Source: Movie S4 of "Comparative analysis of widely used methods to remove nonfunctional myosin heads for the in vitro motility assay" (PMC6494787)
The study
The authors purify rabbit fast skeletal muscle heavy meromyosin (HMM, a myosin motor fragment), adsorb it to a coated glass surface and film actin filaments on it with MgATP. They compare two ways of dealing with ATP-insensitive "dead" heads: pelleting them with actin in MgATP (affinity purification), or covering them with non-fluorescent blocking actin.

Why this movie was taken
It shows both procedures used in series. HMM was affinity purified, adsorbed to a trimethylchlorosilane (TMCS) surface, then incubated with 1 µM blocking actin. Bright objects are rhodamine-phalloidin-labelled actin filaments; HMM and blocking actin are not visible. Single fluorescence panel, 100 frames at 4.98 frames per second (about 0.2 s apart, about 20 s if that is the recording rate), 28.3 °C. Field of view 133.3 x 133.3 µm; no scale bar or clock.

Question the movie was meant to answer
How do the labelled filaments behave when blocking actin is added after affinity purification, in terms of the fraction that move and their speed?

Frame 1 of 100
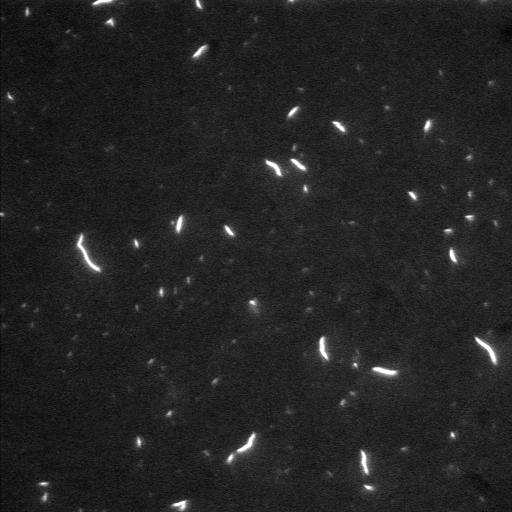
Rabbit skeletal HMM, unseen and stuck to the TMCS surface, is holding labelled actin filaments within its reach, so this is a stripped-down version of muscle's sliding machinery. Each HMM has two heads that bind actin, release phosphate and then ADP as they swing, and let go when new ATP binds; many heads acting in turn push a filament along with its pointed end leading. A head that cannot respond to ATP stays in a rigor-like grip, so a few can slow, stall or shear a filament. Here affinity purification should already have removed most such heads, and unlabelled blocking actin should have occupied the remainder. The experiment asks whether the second step still raises the moving fraction or speed, or whether blocking actin gets in the way.

The population is sparse and dominated by short filaments, mostly about 3–7 µm, with one near 12 µm. Their sharp outlines and gentle bends fit filaments held close to the surface along their length. The many faint specks are probably very short fragments or loosely held actin, perhaps products of shearing by motors or handling. One frame cannot separate gliding filaments from rigor-bound ones, nor show polarity, so motility is still unknown.

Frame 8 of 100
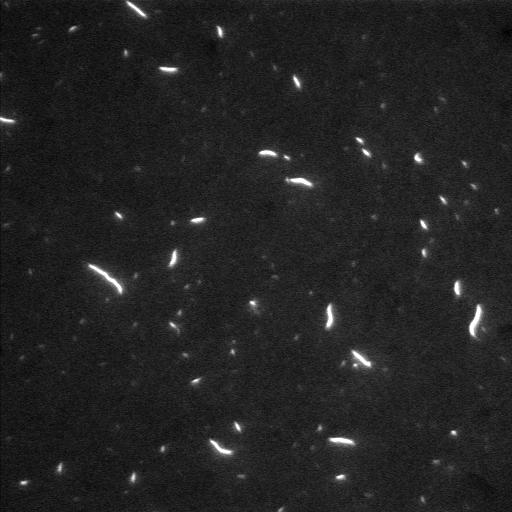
HMM is driving nearly every clearly resolved filament across the surface, so most heads in reach are cycling with ATP. Over about 1.4 s most filaments advance 8–9 µm, roughly 6 µm/s if the stated frame rate holds, and the longest keeps pace with ones a third of its length. Close neighbours slide in opposite directions because randomly placed HMM imposes no common heading; each filament's own polarity does. Filaments curve as they go, the tail following the leading end's track, as expected when successive heads hold them along their length.

A few small spots stay put, perhaps fragments held by residual dead heads or stuck non-specifically. One filament's front deflects beside such a spot, yet it keeps sliding. Near the lower-left edge a filament only about 2 µm long slides in at normal speed and then stops at about 1.0 s, the first clear arrest of a moving filament; a residual dead head could hold it. Another, about 4 µm long, kinks and splits into two pieces that both travel on with no loss of total signal; opposing loads, perhaps from a slow or dead head, could sever it. Blocking actin therefore does not prevent sliding, but any gain needs the purified-only control.

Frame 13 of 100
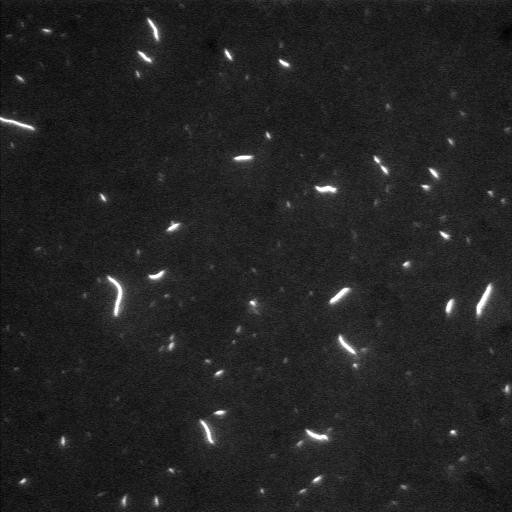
HMM keeps nearly every resolved filament sliding at an unchanged pace: over about 1.0 s the longest, the one entering from the edge and much shorter ones each advance about 6 µm. Such steadiness suggests that new heads bind as others let go, leaving filaments seldom unheld, and that few unblocked dead heads add drag.

The exception is the short filament that stopped near the lower-left edge. It stays within a fraction of a micrometre throughout and swivels about that point, as expected if one attachment, perhaps a residual dead head, pins it while too little drive from other heads pulls it free.

Steering happens at the leading end. The longest filament's front swings through a broad turn and its rear follows the same path, while a short filament bends sharply and straightens without stopping. Probably the free tip wobbles thermally until the next head catches it, which fixes the new heading.

A few spots remain fixed, but they are poor obstacles: one filament glides right over or beside a stationary speck, and another clears one while moving only slightly slower, about 5 µm/s. Two short filaments travel in line at nearly constant spacing, as expected if both share a polarity and a driving speed. I see no new break.

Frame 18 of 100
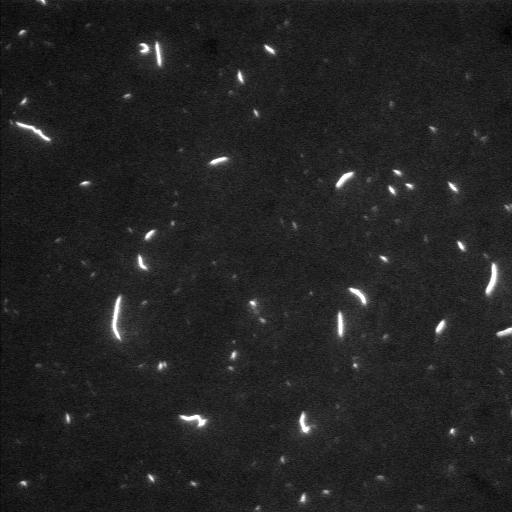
HMM keeps most filaments sliding near 6 µm/s, but one short filament near the top stops making net progress while still being driven. It bends into a hook about 2 µm across and the hook turns roughly half a circle in place over about 0.6 s. That is close to 6 µm/s along the curve, the free gliding speed, so it is more likely running round a very tight circle than pinned hard at its front, though a loose tether could look the same. Its longer neighbour passes unhindered, so whatever bends it is local.

The short filament near the lower-left edge is a different case. It is still held after about 2 s and only swings back and forth about its point of attachment, so a single stuck head is plausible there.

The filament that entered from the edge gains about 5 µm and a kink appears behind its front, either a bend in its track or slight compression.

The two short filaments travelling in line now part, so each tip finds its own heading. Others turn sharply without stopping, and a short filament slides into a longer one's path and keeps going. Purification plus blocking has thus left sliding widespread, but not free of local holds.

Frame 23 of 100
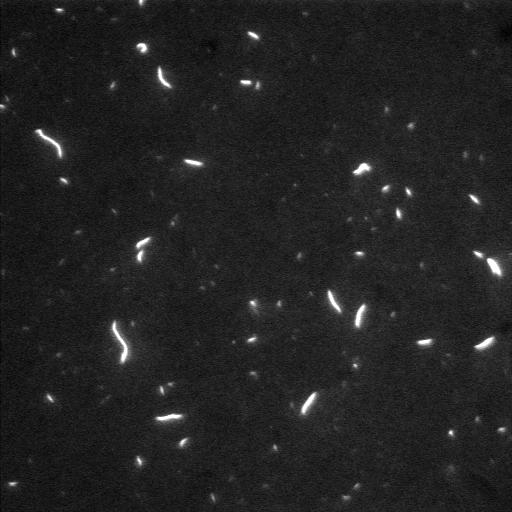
HMM keeps the population gliding near 6 µm/s, but several short filaments show local trouble. The hooked one has not escaped: it keeps turning in the same spot and has nearly closed into a ring, so working heads still push it round its tight circle. A roughly 3 µm filament below the top edge swings sideways, then sits still for about 0.6 s, a plausible brief hold by a residual dead head. At the top edge another, about 2 µm long, glides in at normal speed and halts within the last 0.2 s.

The short filament held near the lower-left edge escapes. After about 2.8 s in place it slides off along its own axis at nearly 6 µm/s, so its working heads kept their drive and the hold was reversible.

Toward the upper right, a filament's front slows while its rear keeps coming, so it bunches up; one near the right edge folds back on itself. The edge filament's main kink stays in one place while the filament slides through it, so it is a bend in the track. Neighbours pass each other in opposite directions without stopping, including two that overlap.

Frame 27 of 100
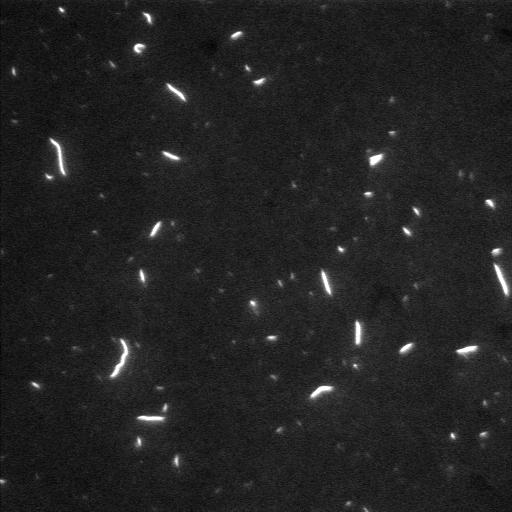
HMM still drives most filaments at roughly 6 µm/s, and some holds prove brief while one persists. The short filament below the top edge, still a moment ago, has set off again and slid about 4 µm. That supports a brief hold: perhaps working heads pulled it off a residual dead head, or a slow head finally let go. The smaller one that halted at the top edge does not recover. It stays in place and only swivels, as if held at one point.

The folded filament at the right edge lengthens from about 5 to 9 µm and thins while its total signal stays the same, so it is one intact filament. Its front glides away at normal speed, drawing the fold out, and it now travels back the way it came: a U-turn. The upper-right filament has not recovered; it passes through W and V shapes into a compact wedge, as expected if heads drive its rear faster than its front can advance.

The near-ring turns through about two-thirds of a circle around an unmoved centre. One turn takes about 1.2 s, as it has since the hook formed, so its heads cycle steadily and tight circling is more likely than a hard pin.

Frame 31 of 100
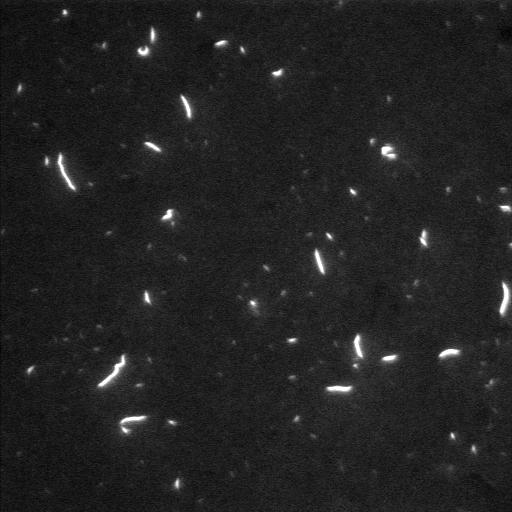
HMM keeps driving filaments even when they are folded, which argues against most of these distortions being complete arrests. The near-ring makes roughly three-quarters of a turn in 0.8 s; for a circle about 2 µm wide that is near 6 µm/s along its contour, the free gliding speed. Its centre also drifts by about 1 µm. This favours gliding on a tight circle over a hard pin, though a loose tether remains possible. The upper-right wedge has meanwhile carried its folds about 4 µm and reopened into separate lobes, so its front was slowed or misdirected rather than held fast.

A new fold forms at left-centre: a straight short filament slides up beside a stationary speck and bunches into a zigzag, plausibly because its front is caught by a residual dead head or the stuck actin while its rear keeps coming.

Elsewhere filaments still glide at about 5–6 µm/s, including tiny fragments. Two short filaments at right converge until they touch, and at lower left a short one meets a longer filament's front, so that apparent hairpin is a contact.

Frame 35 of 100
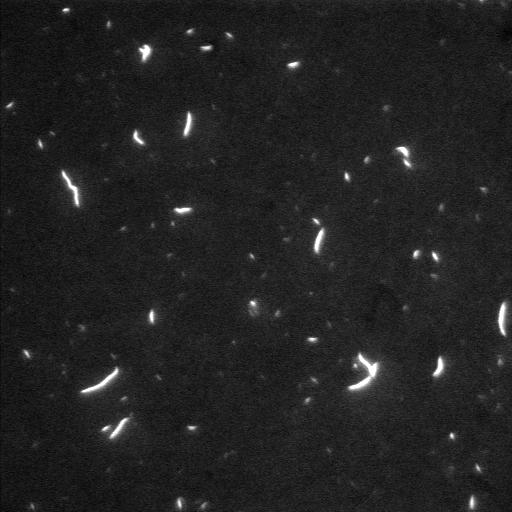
HMM frees the left-centre fold almost at once: within about 0.4 s the zigzag draws out into a straight filament roughly 4–5 µm long and moves off on a new heading, while the speck beside it stays put. A tight turn or a weak hold would both do this; a lasting rigor bond would not.

At upper right the folds open into an arc and a short piece with a gap between them. Together they carry the same signal as the filament did before it crumpled, so it has probably been severed while buckled. HMM forces alone are known to break actin this way in such assays [PMC7948409].

Actin–actin contact is mostly passable. The two short filaments touching at right separate by about 5 µm, and the lower-left pair overlaps and parts. Three filaments now converge into a Y near the lower right; whether they pass is unresolved. The near-ring becomes a compact cluster because a straight neighbour slides into it, so this is not further coiling.

Elsewhere gliding remains near 6 µm/s. The short filament at the top edge is still held and swivelling, and a few spots stay fixed, so holds are sparse but real.

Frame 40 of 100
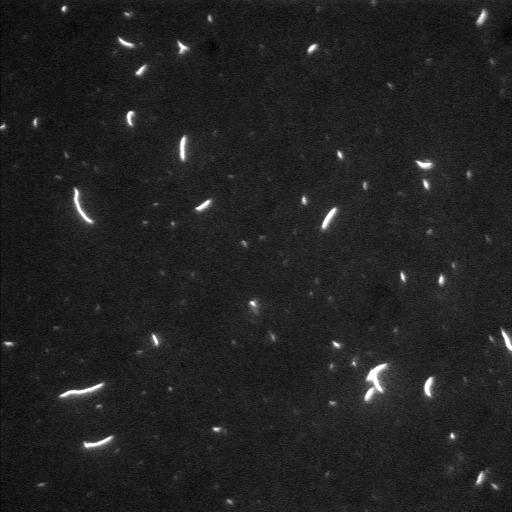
HMM now pulls several tangles apart, so most were temporary crossings or folds rather than rigor-locked knots. The cluster around the near-ring resolves into two filaments. The longer and brighter one, which matches the circling filament in size and signal, leaves nearly straight and covers nearly 6 µm in 1 s. The circling filament has therefore probably escaped its loop at full speed, after its neighbour ran into it. The shorter one, matching that neighbour, stays within about 2 µm while it turns round.

The three filaments at lower right pass through a star-shaped overlap. A short one separates while two still touch, so contact slows their clearance at most briefly. The arc and short piece at upper right part by several micrometres, each gliding at about 6 µm/s, so both products of the probable break remain active.

New contacts form too: two short filaments near the top meet in a Y, and the lower-left pair overlaps again. A filament at upper left hooks its front while advancing about 5 µm. Elsewhere speed is unchanged; the small filament at the top edge is still held, and the same few spots stay fixed.

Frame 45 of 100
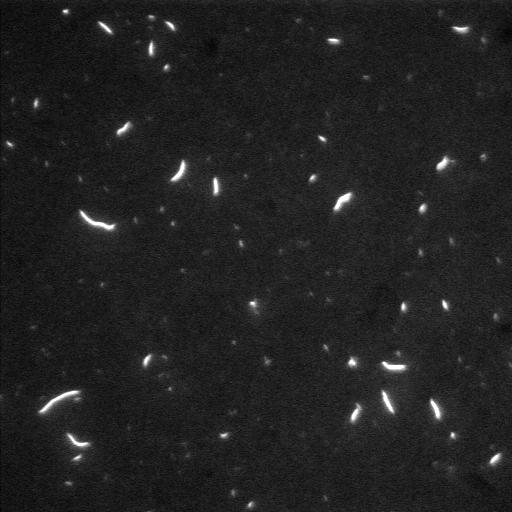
HMM resolves the remaining contacts quickly, so actin filaments meeting here behave as independently driven objects, not as bundles. The last touching pair of the lower-right star parts within about 0.4 s. The Y near the top splits into two short pieces gliding in roughly opposite directions, each covering about 6 µm in 1 s, and the lower-left pair separates again.

The hooked filament at upper left curls almost closed on itself, then straightens and slides back at normal speed. That is a U-turn at constant drive, with the free tip probably caught by heads at a sharp angle, so a hook alone is not evidence of a dead head.

New encounters begin: a filament right of centre meets an oncoming small fragment, so its thickened front is probably overlap rather than folding. A short filament at lower right runs onto a fixed speck and compacts there; hold or passage is undecided. Free filaments, long and short, still move at about 6–7 µm/s.

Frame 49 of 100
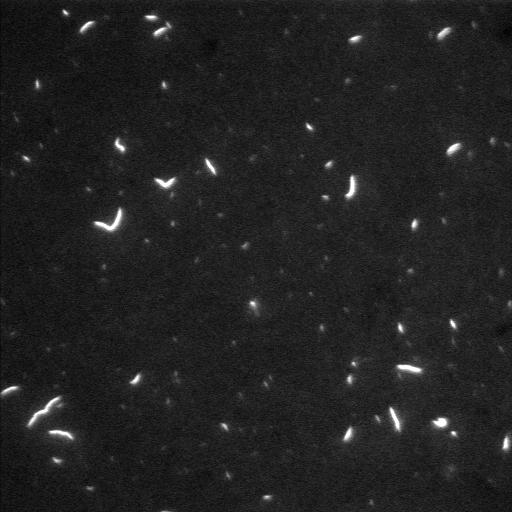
HMM keeps nearly all resolved filaments at about 6 µm/s, but one loses its forward progress. At lower right, its front slows over roughly 0.4 s while the rear keeps coming, so a straight filament about 5–6 µm long collapses into a compact knot with a short tail, its signal nearly unchanged. It folds about 4 µm short of the nearest fixed speck, so the visible speck is not the obstacle. A front doubling back in a tight U-turn or a catch by an unseen residual dead head would both look like this.

The surest hold is the short filament at the top edge. About 5 s after it halted it still only swivels within a micrometre, which fits one attachment acting as a pivot.

The other doubtful encounters clear. The short filament compacted on a fixed speck slides off by about 4 µm, leaving the speck behind, and the oncoming fragment right of centre separates from its partner, confirming overlap.

Sharp turns still cost little speed. The long filament at left bends into a V, its front and rear each advancing about 5 µm through a corner that stays put, so the heads drive the body around a track set by its tip.

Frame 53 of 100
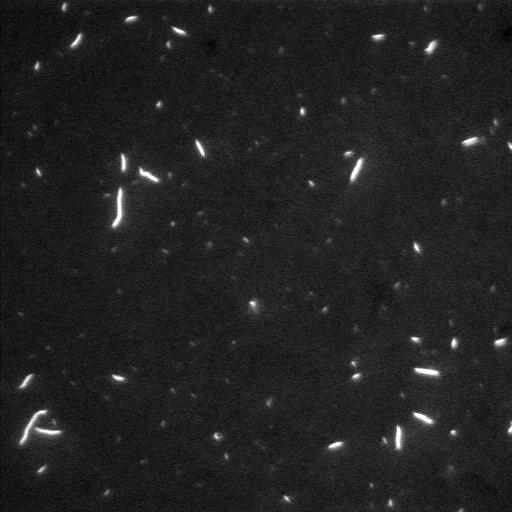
HMM clears both stops still in view. The compact knot at lower right starts drawing out within 0.2 s and is straight by about 0.4 s, roughly 5–6 µm long and apparently whole. Its leading tip moves off at about 6–7 µm/s, away from the fixed speck. Actin polarity fixes which end leads, so the tail of the knot was probably the front already doubling back; a tight U-turn explains the episode with less need for a dead head.

The short filament at the top edge breaks free after about 5.4 s. It swings round, then slides away at nearly 6 µm/s. A hold that long, with swivelling about one point and sudden release, fits a residual dead head or another single attachment that finally lets go, though nothing here shows what held it.

The long filament at left slides its body through the bend and leaves nearly straight, its front gaining about 5–6 µm. It now faces an oncoming short filament, about 4 µm away. A crossing near the top separates, while at lower left one filament's front reaches a longer one, with the outcome open. The same few spots stay fixed.

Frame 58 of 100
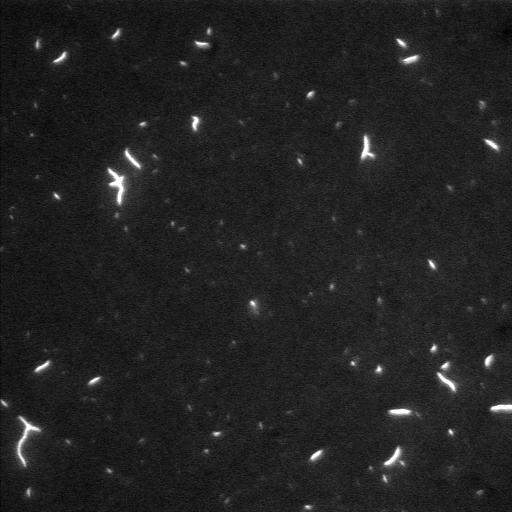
HMM drives actin straight through collisions, showing that the force holding each filament's course comes from the heads beneath it and that contact costs little. At left, the long filament meets the oncoming short one within about 0.4 s. The pair splays into a many-armed overlap, yet the long one's rear still advances about 6 µm in 1 s. Its front probably veers aside while the short filament is deflected across it, though the overlap hides which arm is which.

The undecided lower-left contact proves to be a crossing: the short filament cuts across the longer one as both advance about 5–6 µm. Small fragments also cross larger filaments right of centre and at lower right. Flexible HMM probably lets one filament ride over another.

One filament left of the upper centre bunches into a small zigzag, but its front still advances nearly 6 µm, so this is steering or brief resistance, not arrest. Free filaments keep about 6 µm/s; a few spots remain fixed.

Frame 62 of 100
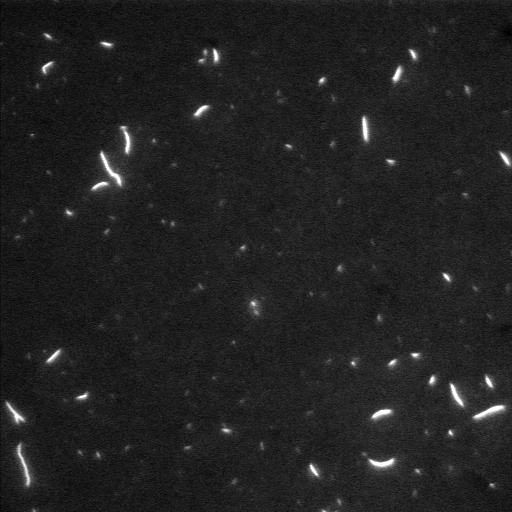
HMM now separates the head-on pair at left, confirming that such collisions deflect filaments without holding or visibly breaking them. The long filament, about 10 µm, veers by roughly 30° but carries on, while the short one leaves sideways along a curve with its signal unchanged. Both advance almost 5 µm in 0.8 s, so heads under each keep delivering their own drive.

The zigzagged filament left of the upper centre contracts into a compact knot for about 0.2 s, then opens into a gentle arc on a new heading. Its progress slows, but brief front-end resistance or a tight turn fits better than a lasting rigor bond.

At lower left the crossing pair parts, and a fragment entering from the edge runs along the short filament in the opposite direction. The apparent hook on the filament just above the collision is another fragment crossing its tip. Free gliding stays near 6 µm/s, and the few fixed specks remain.

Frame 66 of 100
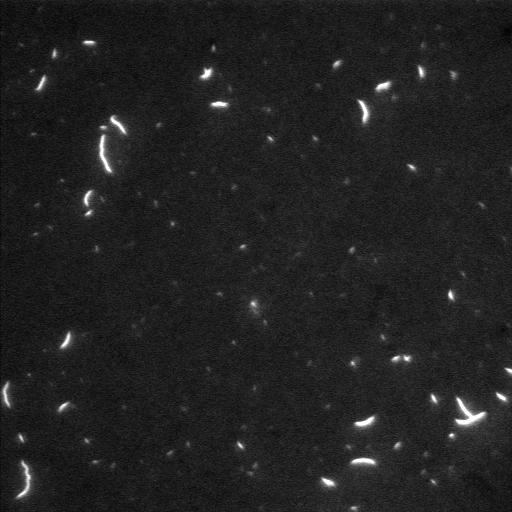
HMM keeps driving the population near 6 µm/s, and earlier doubtful shapes now resolve into passing filaments. At left, the fragment that had crossed a filament's tip is now clear of it, confirming that the hook was overlap. The fragment on the short filament at the left edge also comes off its rear. The former knot left of the upper centre has drawn out into a straight filament advancing about 5 µm in 0.8 s, so whatever slowed it was fleeting.

Two tiny fragments at lower right merge for about 0.4 s and reappear on positions that fit each having continued past the other. Close by, one filament's front runs into the side of another sliding across it, making a T. Both are still advancing 4–5 µm, but whether they cross is open.

The short filament deflected in the head-on collision curls into a C and meets a small fragment. One short filament near the top is now compact, either folded or overlapped. The same specks stay fixed.

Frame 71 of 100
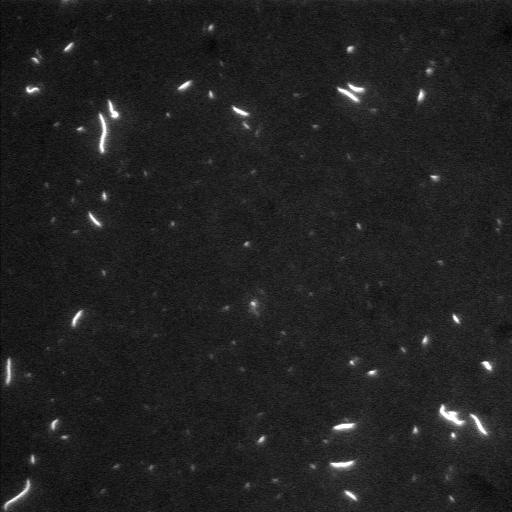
HMM keeps both filaments of the lower-right T under drive, and contact proves no barrier. The crossing filament slides through the other's side and emerges beyond it, about 6 µm further on after 1 s, while the other glides away and its front now overlaps an oncoming fragment. The two tiny fragments that merged there are now far apart, each having moved about 7 µm, which fits passage. The C-shaped filament likewise parts from its small partner, and the compact shape near the top resolves into a filament and a fragment, so it was overlap.

Two self-folds are less settled. At upper left, a short filament's front hooks, the body bunches for about 0.4 s, then one end draws out by about 4 µm, leaving a knot near where the hook began. A tight U-turn or a brief catch by a residual dead head fits. Another short filament nearby coils into a tiny ring and partly reopens, having made little net progress.

Elsewhere gliding stays near 6 µm/s, and the few fixed specks remain.

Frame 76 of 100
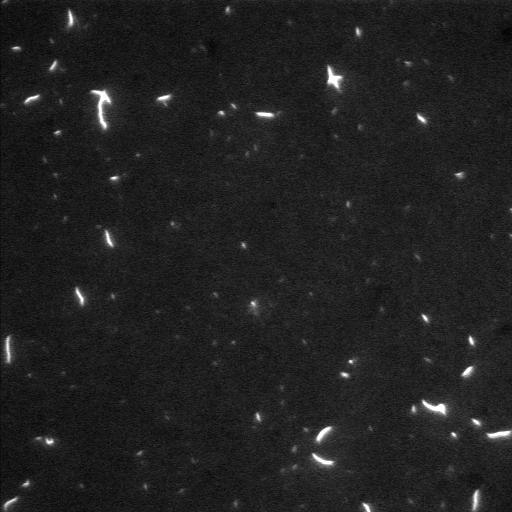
HMM undoes both of the unsettled self-folds, so neither was a lasting rigor hold. At upper left, the knotted filament draws out straight within about 0.2 s, apparently whole, and glides beside the long one before its front swings across the long filament's leading end to make a T. The small ring nearby takes about 0.8 s to open into a straight filament about 4 µm long, having shifted only 2–3 µm. A tight turn or a brief catch could explain either.

At lower right, the oncoming fragment emerges behind the filament it overlapped and moves off. That filament's front turns sharply and gains about 5 µm while the thickened bend stays nearly in place, so its heads are feeding the body through a corner in the track.

New encounters build: two neighbours near the top converge into a star whose outcome is open, and two filaments near the bottom curve their fronts toward each other. Free gliding remains about 6–7 µm/s, and the fixed specks persist.

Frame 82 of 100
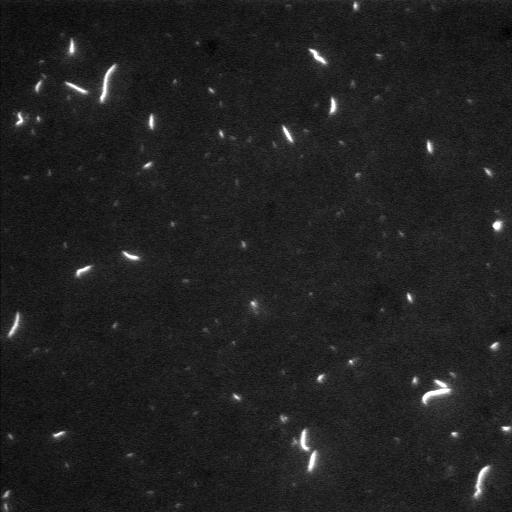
HMM clears all the encounters left open, so contact again deflects filaments without stopping them. The star near the top separates within about 0.6 s into two filaments. At upper left, the short filament that had swung across the long one leaves sideways, while the long one continues about 7 µm in 1.2 s. The pair near the bottom meets as a V, then parts; their final positions suggest they crossed, though the overlap hides the moment.

At lower right, the turning filament completes a U-turn as its body follows the tip through a C about 3–4 µm across. Its front then meets an oncoming short filament, which is deflected but still touches it.

Two new slowdowns are unresolved: a short filament at upper left bunches into a zigzag over about 0.4 s, and one that entered at the right edge contracts to a compact knot. Each could be a tight turn or a catch by a residual dead head. Most others keep near 6 µm/s; the fixed specks remain.

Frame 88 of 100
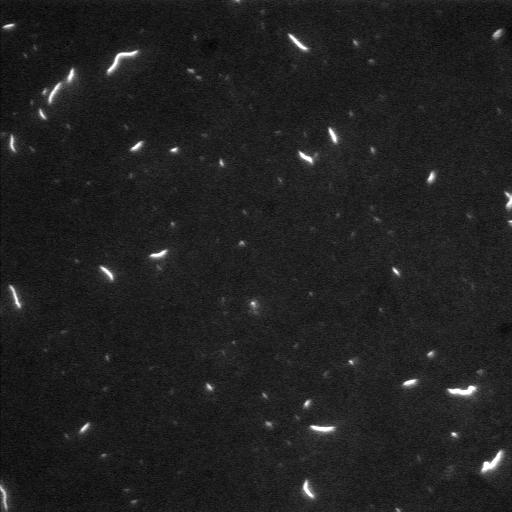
HMM clears both open slowdowns, so neither was a lasting rigor hold. The upper-left zigzag straightens within about 0.2–0.4 s and ends about 7 µm away; the compact filament at the right edge opens as fast and glides about 6 µm before apparently crossing an oncoming one. Tight turns or brief catches remain possible.

At lower right, the U-turned filament and its deflected partner separate within about 0.4 s and travel opposite ways. The longer one straightens, then its front lags and hooks over the last 0.4 s while its rear still advances near 6 µm/s; a brief catch or a new turn would look alike.

Tips keep setting the route: the long upper-left filament feeds its body through a corner that stays put, and one near the bottom turns a right angle without stopping. The bottom-right filament also kinks, yet keeps advancing. Free gliding holds at about 6–7 µm/s, and the few fixed specks persist.

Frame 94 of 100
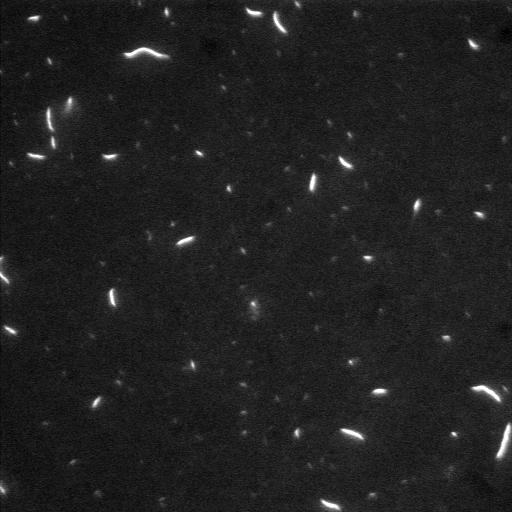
HMM clears the last open slowdown, so the hooked front at lower right was not a lasting rigor hold. Its fold opens within about 0.4 s, the tip moves off on a new heading and ends about 7 µm away after 1.2 s, and the body then bends along behind it. A tight turn still explains this as well as a brief catch. The bottom-right filament draws out its kinked trailing end the same way, leaving a straight filament about 9 µm long.

Tips keep turning without stopping: one right of centre swings downward and parts from the fragment beside it, and a short one at left-centre crumples slightly, then straightens. At upper left, a short filament slides about 7 µm with its leading end spread and out of focus behind a sharp rear, perhaps because that end is lifted off the heads while the rear is still driven.

The crossing pair at the right edge leaves view. Gliding stays near 6 µm/s and no filament that was moving stops for long here. The brightest fixed specks resemble very short filaments that never move, so a little immobile actin remains; whether blocking adds anything still needs the purified-only control.

